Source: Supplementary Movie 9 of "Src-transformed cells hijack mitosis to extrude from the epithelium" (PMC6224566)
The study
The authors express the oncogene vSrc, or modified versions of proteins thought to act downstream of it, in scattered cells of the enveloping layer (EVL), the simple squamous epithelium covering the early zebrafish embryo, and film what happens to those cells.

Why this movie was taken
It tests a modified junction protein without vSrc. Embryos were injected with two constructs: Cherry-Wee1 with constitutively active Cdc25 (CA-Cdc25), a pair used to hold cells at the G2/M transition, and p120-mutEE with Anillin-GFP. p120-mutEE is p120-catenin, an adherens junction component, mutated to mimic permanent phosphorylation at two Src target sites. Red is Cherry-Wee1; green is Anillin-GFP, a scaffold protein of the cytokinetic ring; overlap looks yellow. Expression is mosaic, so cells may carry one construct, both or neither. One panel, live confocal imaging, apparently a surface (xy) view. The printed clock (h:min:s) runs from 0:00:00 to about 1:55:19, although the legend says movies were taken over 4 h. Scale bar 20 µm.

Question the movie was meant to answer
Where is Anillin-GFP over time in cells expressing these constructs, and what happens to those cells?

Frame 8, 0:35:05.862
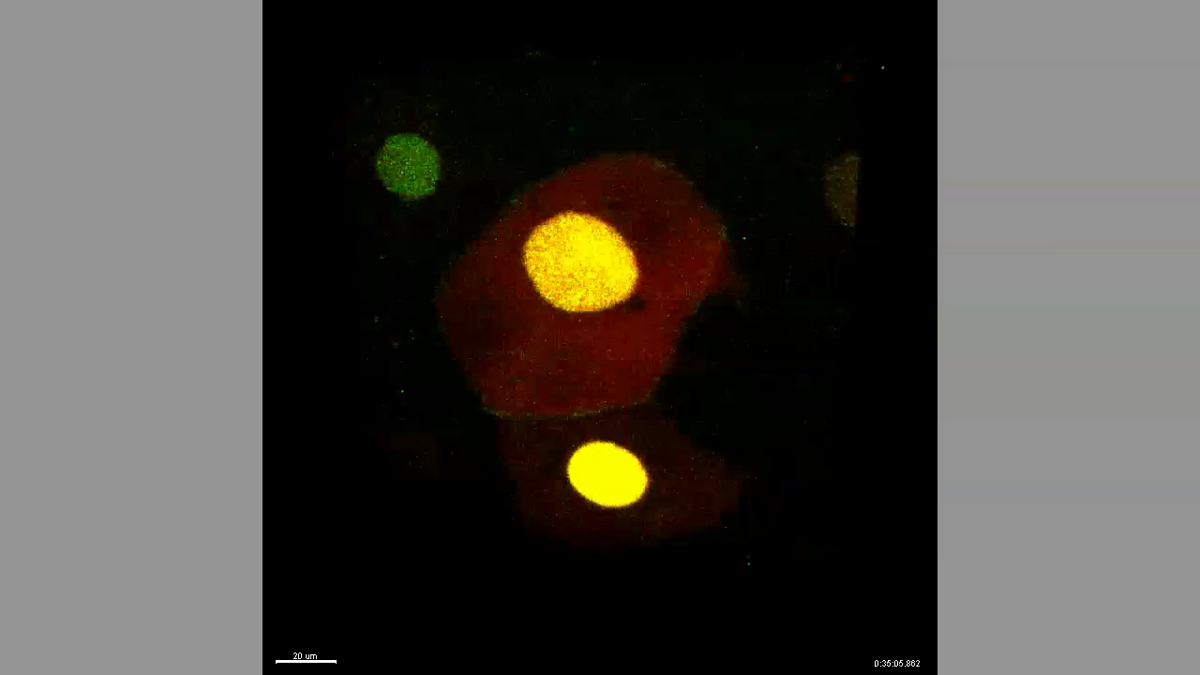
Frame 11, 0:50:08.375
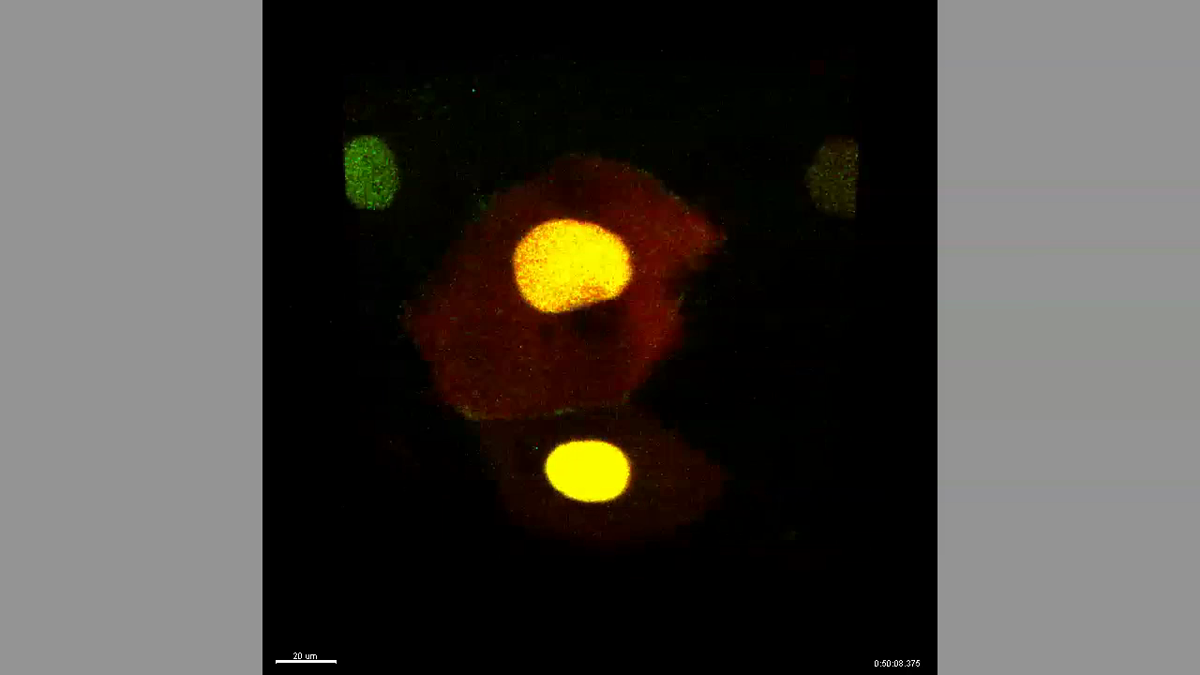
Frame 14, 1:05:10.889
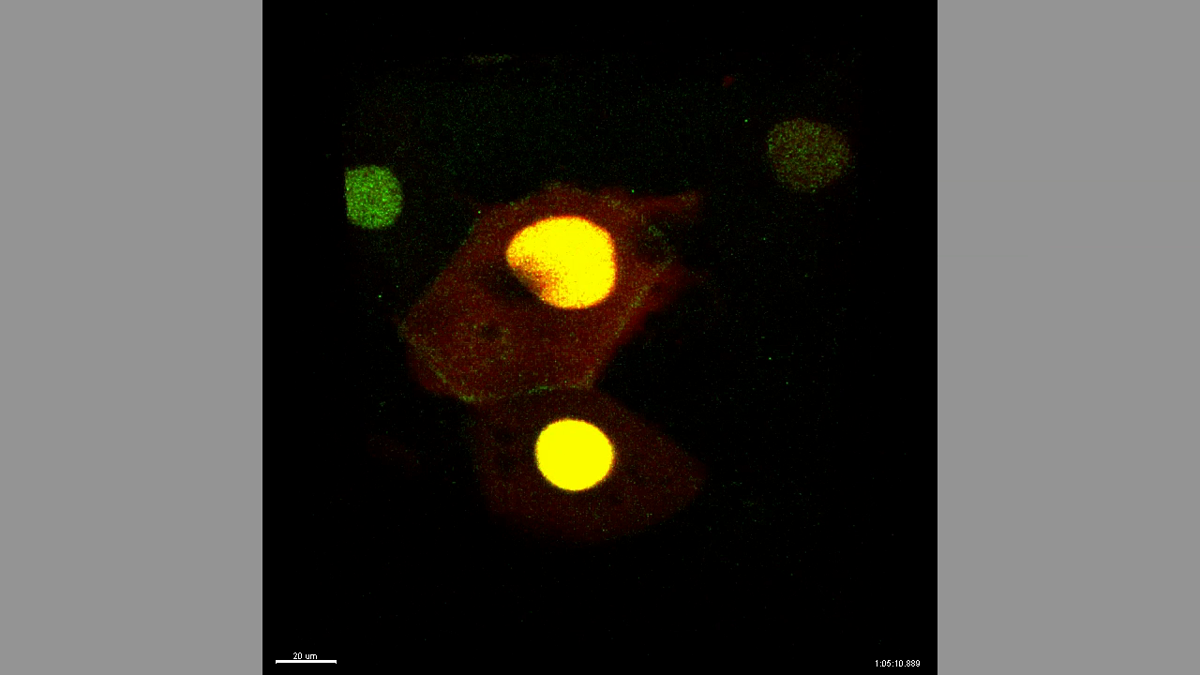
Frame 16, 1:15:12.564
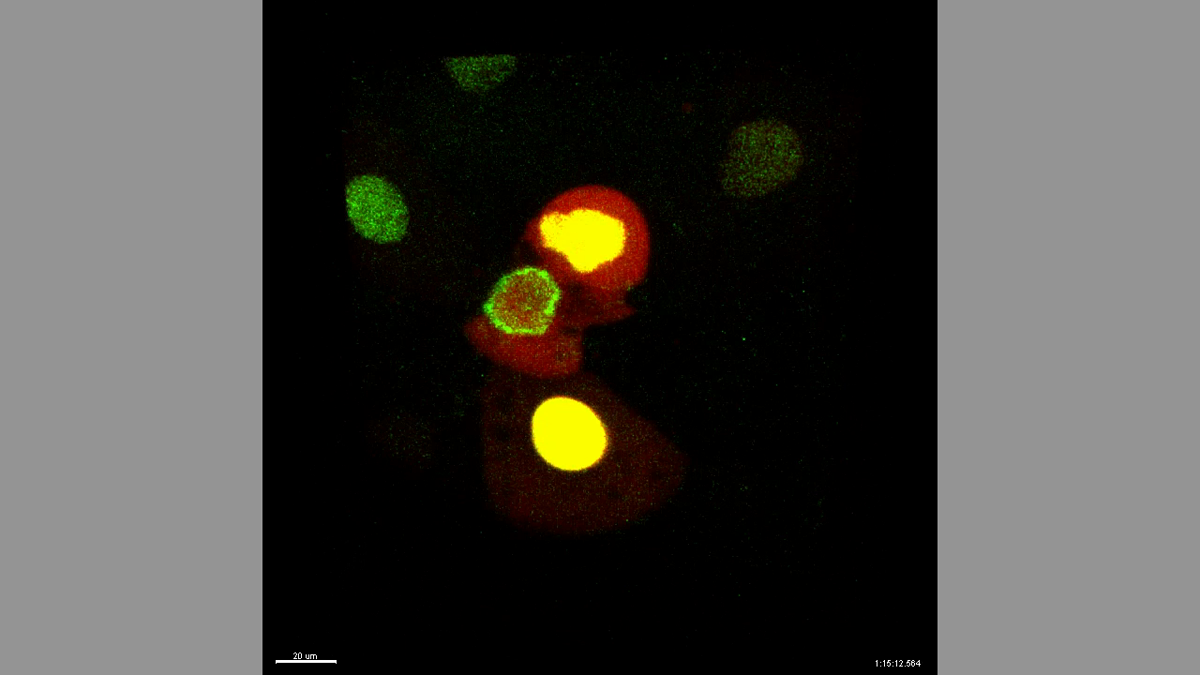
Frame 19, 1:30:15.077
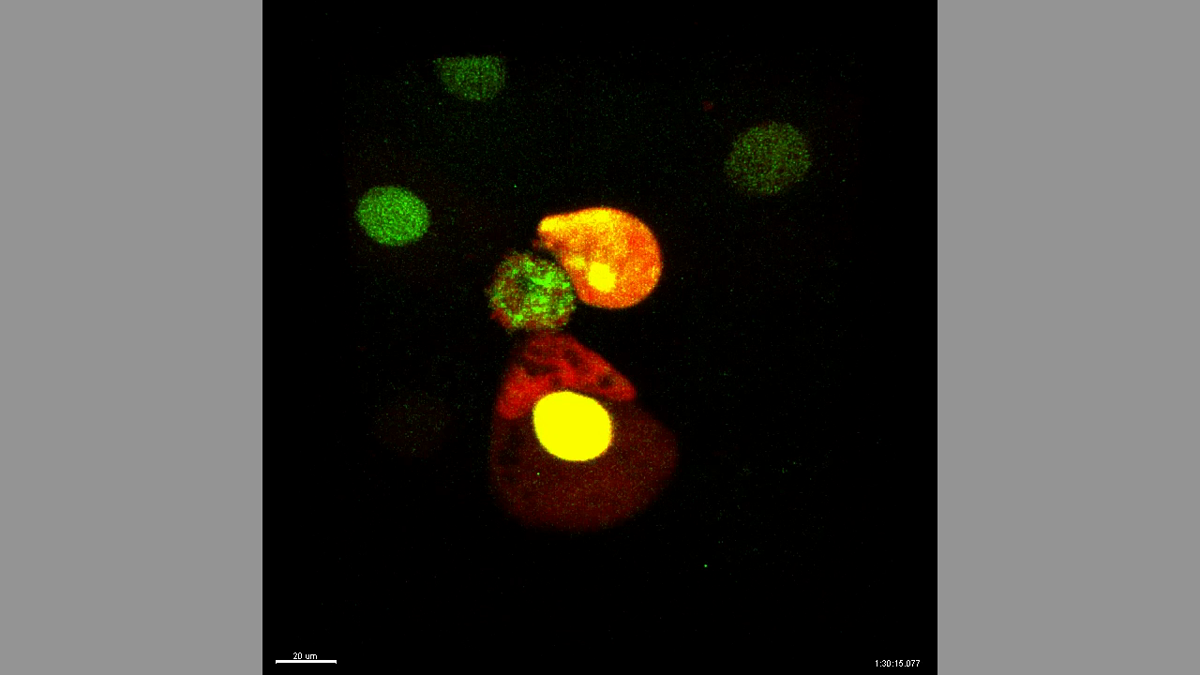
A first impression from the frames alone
Anillin lines the whole cell outline and closes as a ring while the nucleus is still sealed. Seen: faint anillin lines appear along several margins at frames 13-14, when the cell is still nearly full size. They become a bright closed ring at frames 15-16. The nucleus holds Anillin-GFP and Cherry-Wee1 behind a sharp edge until about frame 17. Known: in mitosis the nuclear anillin pool is released before it works at the cortex, and the paper's normal EVL division follows that order. Inference: cortical recruitment is separate from envelope breakdown, so it probably draws on a cytoplasmic, newly made or slowly exported pool. This is the central positive result for p120-mutEE, but it rests on one cell.

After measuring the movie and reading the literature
Junction ring forms while the nucleus looks intact
In one fish skin cell, a protein that normally helps cells divide forms a closing ring at the cell's border about 5 to 10 minutes before the nucleus visibly spills its contents, an order that the source paper already describes for cancer-gene cells and prints for this very cell.

A normal cell in this embryonic skin keeps anillin in its nucleus until division. In the normal-division movie (one cell) the nuclear pool vanishes between two frames and floods the cytoplasm, and only then is a faint outline seen. Does a cell with p120-mutEE reverse this order?

In the one extruding cell of this movie, yes, at 5-minute sampling; the other double-positive cell formed no ring. A faint line lies on the margin shared with that lower cell from about frame 8. At frame 14 the outline is enriched: 47% of sectors exceed the interior 95th percentile, against 15-25% in frames 11-13. Frame 13 alone does not pass, and an earlier automatic outline test did not single out frame 14. A bright closed polygon at 15 collapses to a blob by 17. Green near the nucleus rises at 16 together with red, outpaces red at 17, and the nucleus disperses at 18. The ring leads by 5 to 10 minutes. It lies inside the red body at 15-16, and the published side view shows a green apical body above the departing cell.

'Sealed' goes too far. The nucleus is already shrinking in projection. Non-nuclear green rises 43% between frames 13 and 14, as the margin brightens, against 14% in the lower cell. A coding change and a tighter frame-14 outline weaken this, but it fits early leakage, which the authors report in vSrc cells and which is known in prophase. The ring with its enclosed area holds roughly twice the displayed green of the earlier cytoplasm while the displayed nuclear total drops. Saturation prevents a firm budget. So recruitment before overt breakdown is seen; a non-nuclear source, an intact envelope and the causal role of p120-mutEE are untested here.

The result is not new. The paper states that the vSrc ring forms in addition to nuclear localisation, that normal junctional anillin follows envelope breakdown, and that premature cytokinesis occurs before breakdown. Movie 4, one vSrc cell, shows a ring around a compact nucleus more slowly and clearly. Figure 7d prints the key frame of this movie. Recruitment of a cytoplasmic anillin pool, boosted by nuclear rupture, is published in migrating cells.

What remains is the timing in one p120-mutEE cell and the question of source. A nuclear-import reporter with photoconvertible anillin at 30-second intervals would settle it. The authors saw basal extrusion in two cases in five movies, so generality is uncertain.

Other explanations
Probabilities are not exclusive; A and B can act together with the best explanation.
A. Early partial permeability feeds the ring (about 40%). For: non-nuclear green +43% at frame 14, budget, increased permeability without full NEB reported in vSrc cells, envelope leakage before lamina breakdown in DT40 prophase. Against: coding change, tighter polygon, sharp nuclear edge; the rise partly reverses at 15 (9-13 px band 17.4 to 11.6). Untested: import reporter.
B. Concentration by shrinking apical area makes the line bright (about 15% as the whole account). For: area collapses as it brightens. Against: frame 14 line before most of the collapse; Movie 4.
C. Neighbours' anillin (under 5%). For: neighbours carry Anillin-GFP. Against: ring shrinks with this cell and ends as a green blob beside it, breaking into puncta. Untested by clone labelling.
D. Dying or overexpressing cell (about 15%). For: 2 extrusions in 5 movies, both with death. Against: Supplementary Fig 7B overexpression extrusions show no junctional Anillin, per authors.
E. Codec artefact (under 5% for the ring; likely contributes at 13). Against: Fig 7d at 1:10 shows the ring.

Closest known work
Nearest: PMC6224566 (source, opened): same cell, same ring, same 'before NEB' conclusion, stated for vSrc. Left as new: only the 5-10 min timing in one p120-mutEE cell, and an open question on source. 
PMC12404997 (opened at passages): interphase cytoplasmic pool of mainly nuclear anillin is recruited to cell poles under confinement, boosted by envelope rupture; also cites anillin at junctions of MCF7 monolayers. Same principle; differs in cell, trigger, no junction ring. 
PMC8823707 (opened at passages): envelope barrier lost early in prophase before lamina breakdown; supports rival A; no anillin ring. 
Listed from abstracts only: PMC6424563 (anillin in Xenopus epithelial mechanics), PMC5192218 (p120, RhoA and MKLP1 in cytokinesis), PMC3763371 (Ect2 export in prophase).

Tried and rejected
Automatic red-threshold outlines cut into the cell at frames 10-13 and did not single out frame 14; replaced by hand-drawn polygons for frames 11-14, a choice made after seeing them fail, and the frame 14 polygon is tighter. Nuclear content not used as a leak measure because of saturation. Ring budget kept only as order of magnitude. Positive control for dispersal: Movie 3, halo 13.1 to 21.9 between frames 7 and 8. In Movie 4 the halo rises gradually (5.4 to 37 over frames 1-37), but ring light enters those bands, so it cannot separate leakage from recruitment. A check failed (missing module).

